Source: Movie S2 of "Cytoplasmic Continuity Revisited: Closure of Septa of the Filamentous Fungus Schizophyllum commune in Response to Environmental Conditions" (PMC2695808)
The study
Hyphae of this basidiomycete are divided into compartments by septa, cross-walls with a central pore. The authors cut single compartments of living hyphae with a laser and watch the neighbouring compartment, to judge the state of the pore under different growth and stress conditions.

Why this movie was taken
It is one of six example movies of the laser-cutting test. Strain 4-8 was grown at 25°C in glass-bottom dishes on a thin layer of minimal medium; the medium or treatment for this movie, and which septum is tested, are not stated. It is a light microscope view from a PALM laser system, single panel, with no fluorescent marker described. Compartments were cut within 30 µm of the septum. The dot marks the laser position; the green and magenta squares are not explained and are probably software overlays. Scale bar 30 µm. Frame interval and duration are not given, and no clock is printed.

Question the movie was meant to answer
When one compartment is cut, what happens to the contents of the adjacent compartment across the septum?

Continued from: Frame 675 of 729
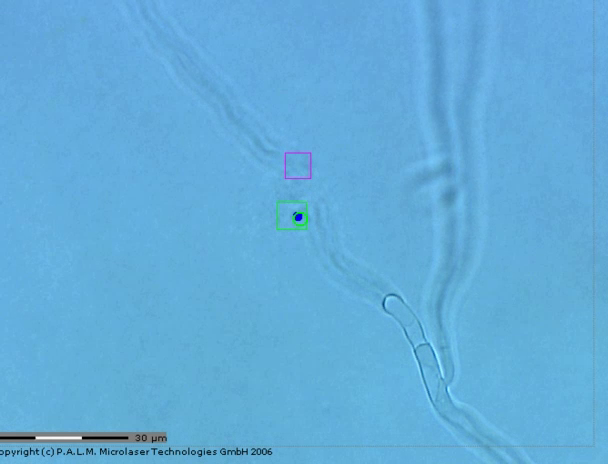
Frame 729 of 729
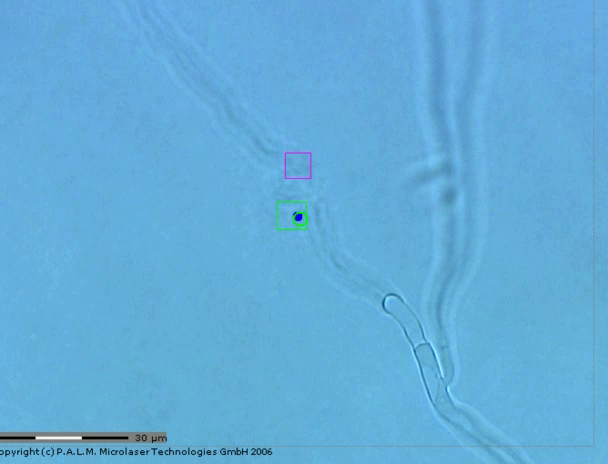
The wounded compartment's residue is still creeping away from the septum as the movie ends, while the neighbour remains full. The curved boundary reaches about 5.6 µm from the cross-wall, advancing more slowly than before and becoming fainter. The gap between the stumps persists without closure or regrowth. The smudge between them looks slightly more mottled, which could be a little expelled material or a small focus change. The cross-wall remains arched toward the wound, and the tube beyond it keeps its width.

Taken together, the movie answers the question in one direction: when one compartment was cut, the next did not visibly empty across the septum. Its steady width and the arch that appeared at the cut fit turgor held behind a closed pore. The slimming of the tube right up to the cross-wall places the pressure step at this septum rather than at the bend.

The plug itself is never resolved, so pre-existing closure and very rapid sealing at wounding both remain possible. Slow seepage balanced by osmotic water uptake also cannot be excluded, and the withdrawing boundary could be its trace as well as a sign of retracting cytoplasm. Without the growth condition, this single result cannot say what controls closure.

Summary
Septa divide *S. commune* hyphae into turgid compartments, which can share cytoplasm through a central pore. An open pore exposes the neighbour when one compartment is wounded. Times are frame numbers, as no clock is given. Through frame 235 the hypha looked intact, with a flat cross-wall just above the fork; its small shifts at 221 and 227 were probably stage moves. By 237 the laser had fired, producing a bubble, probably gas or vapour. At once the wounded tube slimmed from about 3.8 to 3.3 µm right up to the septum, the bend moved about 1 µm toward the septum, and the cross-wall arched about 0.6 µm toward the wound. The tube beyond kept its width of about 3.7 µm. This is what a pressure drop on the cut side, with turgor held beyond the septum, should produce. The bubble dwindled until about 399 and was gone by 491, exposing a gap of roughly 10 µm. Meanwhile the residue in the septum-side piece crept toward the wound. A rounded boundary left the septum late in the 399–491 interval and was about 5.6 µm away by 729. The arch persisted, the neighbour did not narrow, and the stumps neither closed nor regrew. The septum probably sealed its pore, either before the cut or very quickly after it.

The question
The neighbouring compartment kept its contents as far as can be seen: no stream crossed the septum and its tube did not narrow. The movie answers this partly. It argues strongly against bulk discharge, but shows closure only indirectly. The best evidence is the flat septum and equal pressure-filled tubes at 235 against the arched septum and slimmed cut side at 237, still present at 343, 373 and 729. The slimming between bend and septum also argues against a sealed septum hidden at the bend. The arch cannot date the closure: in Movie S4, described as an open septum that closes quickly, the septum also becomes rounded toward the wound after the cut. The pore itself, when it closed, slow seepage of clear fluid, and the growth condition remain unknown.

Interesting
1. The septum changed from flat to arched at the cut and stayed so. It may act as a flexible diaphragm that reports a turgor difference. I am confident of the shape change and moderately confident of the cause, since the cut-side tube slimmed at the same moment. Cutting the neighbour next, or raising external osmolarity, should flatten it.

2. A rounded boundary withdrew from the wounded face of the septum between about 450 and 729, following faster drift of fainter features from about 373. Residual cytoplasm may be retracting from the septum, or clear fluid seeping through the pore may be pushing it. I am confident of the movement and unsure of the cause; the boundary's bulge toward the septum mildly favours retraction. A small dye loaded into the neighbour would test seepage, and a membrane dye would show what the boundary is.

3. The bend moved about 1 µm toward the septum and did not return after the bubble vanished. The hyphal wall may be stretched elastically by turgor and shorten when that is lost, as its slimming suggests. Confidence is low to moderate, because the bubble's shove followed by sticking could also displace it. Plasmolysing uncut hyphae, or cutting with less bubble formation, would separate these.

